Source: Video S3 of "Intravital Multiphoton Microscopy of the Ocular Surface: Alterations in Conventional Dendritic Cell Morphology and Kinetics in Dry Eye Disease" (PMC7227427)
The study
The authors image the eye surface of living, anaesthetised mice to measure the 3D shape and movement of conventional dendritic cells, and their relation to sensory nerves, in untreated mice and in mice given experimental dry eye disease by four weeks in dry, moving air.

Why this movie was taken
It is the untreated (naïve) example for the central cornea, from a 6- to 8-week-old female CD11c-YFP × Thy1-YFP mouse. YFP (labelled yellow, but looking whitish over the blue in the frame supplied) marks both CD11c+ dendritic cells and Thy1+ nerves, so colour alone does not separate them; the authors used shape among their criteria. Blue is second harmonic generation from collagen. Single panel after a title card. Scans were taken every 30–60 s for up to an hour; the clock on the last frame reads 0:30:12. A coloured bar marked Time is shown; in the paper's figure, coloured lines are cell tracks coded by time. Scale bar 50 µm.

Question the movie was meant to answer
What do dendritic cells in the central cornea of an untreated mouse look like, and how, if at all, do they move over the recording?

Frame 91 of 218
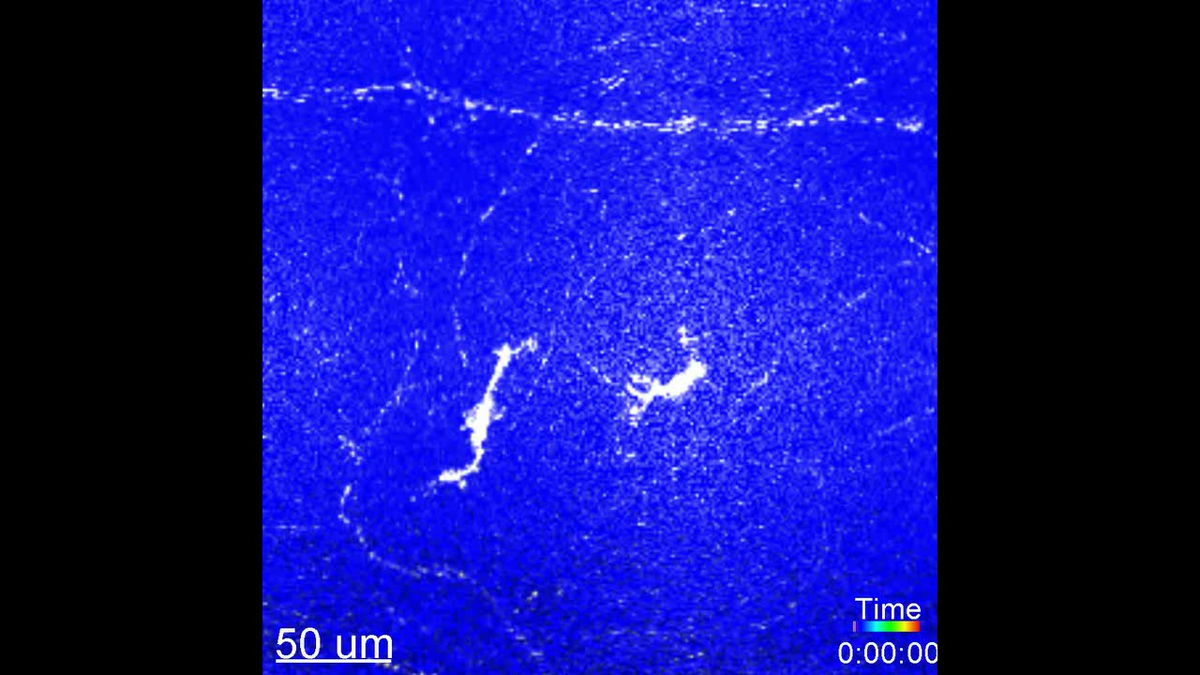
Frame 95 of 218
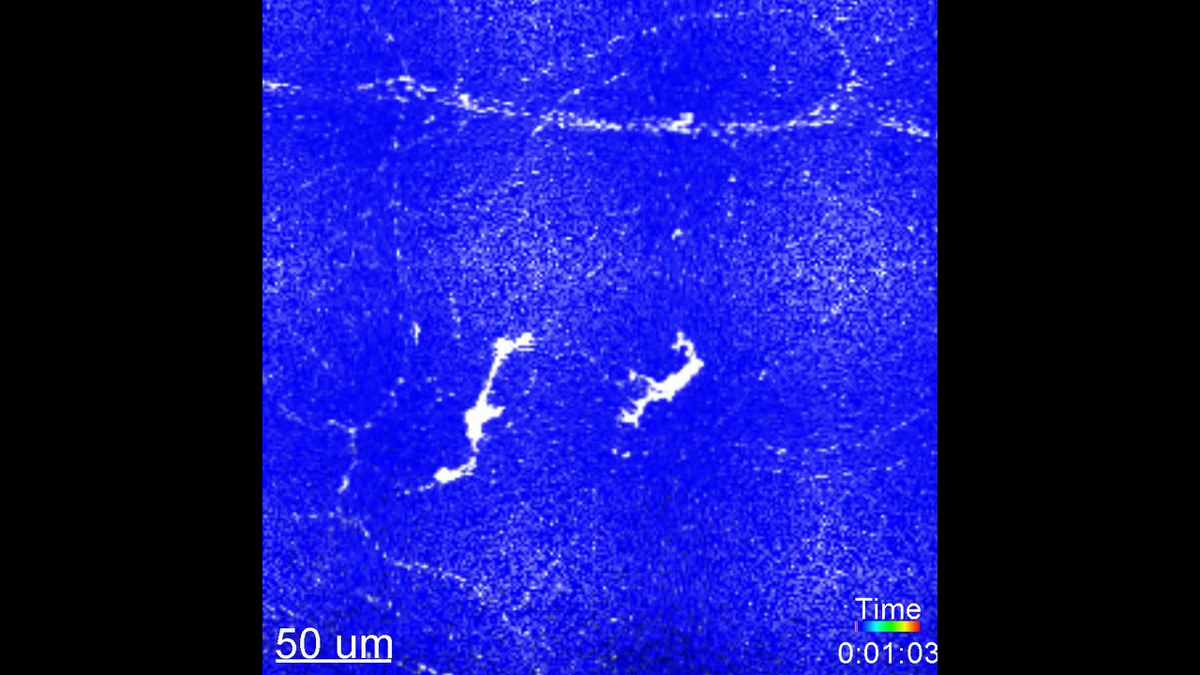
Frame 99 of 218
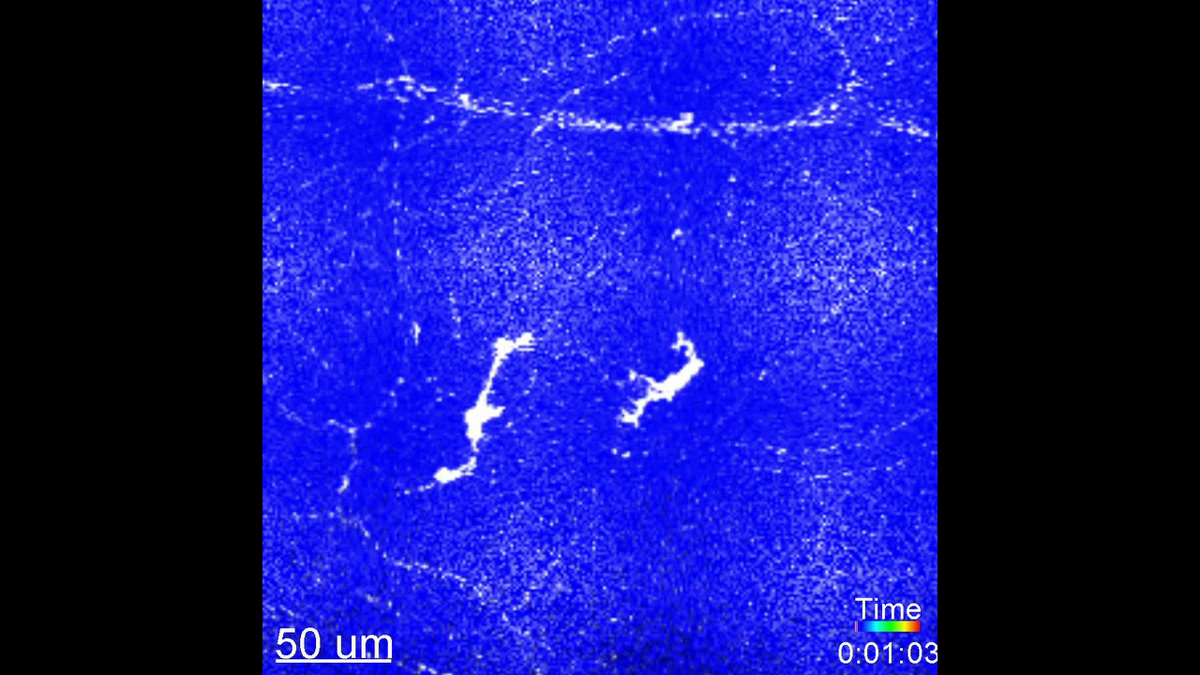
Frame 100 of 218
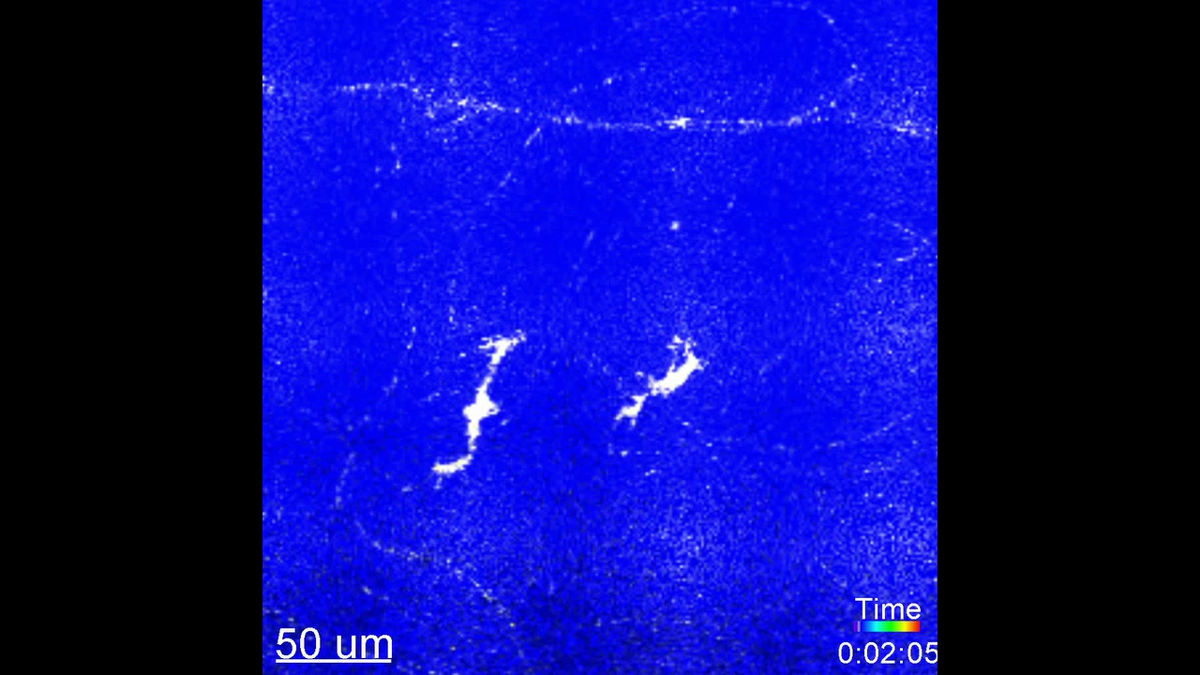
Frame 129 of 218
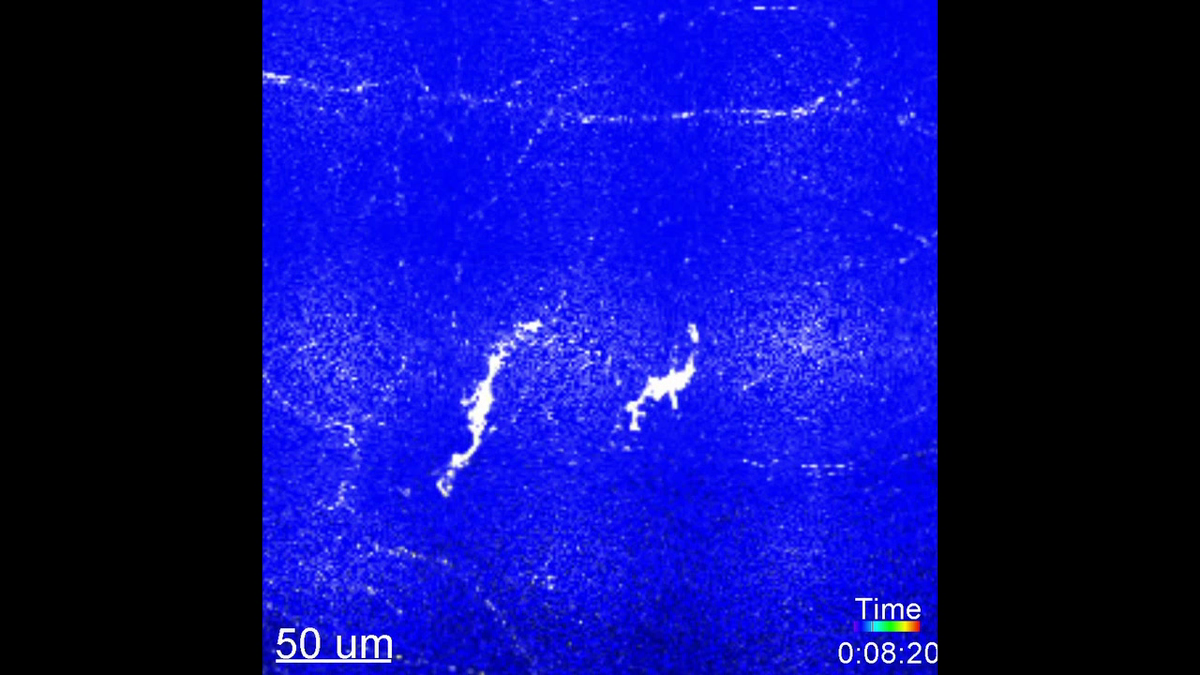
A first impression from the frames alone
A dendritic process reaches the same fixed, possibly axonal, spot in two separate episodes. Seen: a small YFP-positive spot keeps nearly the same place through the half hour (clear at 116, 134, 147, 155, 160, 207 and 214). The elongated cell's lower extension ends at or very near it in the first minute (91-99), draws back, reaches it again at about 17:42-20:49 (165-177), then withdraws for good while the spot stays. At 13:32 (147) a faint thread runs from the forked axon's junction to the spot, with weaker dots on the same line at 116 and 214. Inference: the spot may be a bead or ending on a fine axon branch that the cell revisits. That would be repeated nerve sampling by a resident dendritic cell, which a contact count from a still image would miss. A chance overlap in projection, or regrowth along an old path, is also possible.

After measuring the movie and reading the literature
Immune-cell arm approaches and leaves a fixed spot
In the eye surface of one living mouse, one immune cell's arm approaches a tiny fixed spot, then withdraws and leaves a faint thread leading to it, but two separate touches and a nerve identity for the spot are not proven.

Two tests that the claim needs cannot be run: whether the arm's tip and the spot lie at the same depth, and whether the spot is nerve, since cell and nerve share one colour. A third, a link between the visits, came out negative in its strict form.

The movie shows two dendritic cells among fine axons in the centre of a healthy mouse cornea. The claim is that the lower arm of the elongated cell reaches the same fixed, perhaps axonal, spot twice.

There are 30 scans about one minute apart. After alignment on the nerves, a small punctum appears at the claimed place, above threshold in 29 of 30 scans against 21% in blank tissue, and fixed within 1-2 um. Single scans often do not separate it from noise. The spot is real.

The tip comes within 8 um in 5 of 30 scans: at 1.0, at 13.5 and at 16.7-18.8 min. Only the last episode survives a stricter outline of the cell; the others depend on a thin thread and a dot. At 20.8 min, within the claimed second visit, the tip is already about 14 um away. The arm then shortens and ends about 30 um off while the spot stays.

After withdrawal a faint thread leads from tip to spot: with the cell masked, 6 of 6 scans exceed lines turned about the tip (p=0.016). For the interval between the visits the same test gives 7 of 13 scans (p=0.15), so I cannot say whether the cell let go. My earlier positive result there had not removed the cell's halo.

A weak path from spot to axon recurs in both halves of the data but is missing in scans 16-21. An axon twig along which the arm runs is slightly favoured, because the spot is present from the start; a thin remnant of the cell, separate touches, or chance overlap remain open. Puncta and axons are common here. None of 3 other movies opened shows the sequence, though only Video 4 was a fair comparison, inspected by eye without tip tracking.

The authors score contact once per cell and track bodies; S5 puts about 73% of naive central cells in contact. Fig 3A appears to show this cell shortening, with no comment on the spot. Contact between corneal dendritic cells and nerve endings is established. What is left is a single example of an arm approaching and leaving one fixed point. It does not show repeated nerve sampling.

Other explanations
1. Thin tether or retraction fibre of the cell (about 25%). For: thread exposed where the process withdrew; knob-ended cDC dendrites in Video 7. Its bow changes by under 2 um between scans 24-26 and 27-29, near alignment error. Against: the spot precedes the withdrawal; weak path on its far side.
2. Repeated separate touches of an axon bead (about 20%). For: approaches at 1.0, 13.5 and 16.7-18.8 min; no proven link in between (p=0.15). Against: only 1 of 3 episodes survives the stricter mask; one spot; bead identity unproven.
3. Chance overlap in projection, or regrowth along an old path (about 25%). For: axons are dense; 46 puncta candidates in the field, many on axons or cell margins; many cells overlap axons in Video 4. Against: late thread in 6 of 6 scans.
4. Noise, drift or held frames making the spot (under 3%): excluded by the aligned averages.

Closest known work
Nearest opened: PMC7227427 (source): same cell, cDC-nerve contact and slower bodies of contacting cells; does not follow tips or a fixed spot. PMC5090364 (opened, passages): dendriform corneal DCs in intimate contact with sensory fibres and endings, and any cell in that layer would be near nerves; no process dynamics in the passages read. Left as new: one example of a process approaching and leaving one fixed point, with a thread exposed afterwards.
Abstract only: PMC2583051 (skin Langerhans cells, sessile, occasional dendrite movements); PMC9101330 (human corneal DC time-lapse, body speed); PMC3458805 (neuropeptides and airway DC motility); PMC9786993 (retraction fibres bearing swellings, model for the tether rival); PMC4351979 (Thy1-YFP16 labels about half of trigeminal neurons, so some axons may be unlabelled here).

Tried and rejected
First segmentation broke the process and gave false distances; the stricter mask still did so in scans 1 and 3. A first normalised montage failed through a coding error. My first reading, a nearly continuous link through the half hour, came from a check and was narrowed after a check. Spot brightness against tip distance: no relation. Thread straightening as proof of tension: too small to use. A first puncta search used too high a threshold and missed even the spot; at a lower one it gave 46 candidates, including one at (349,364), in 90% of scans, beside the other cell.

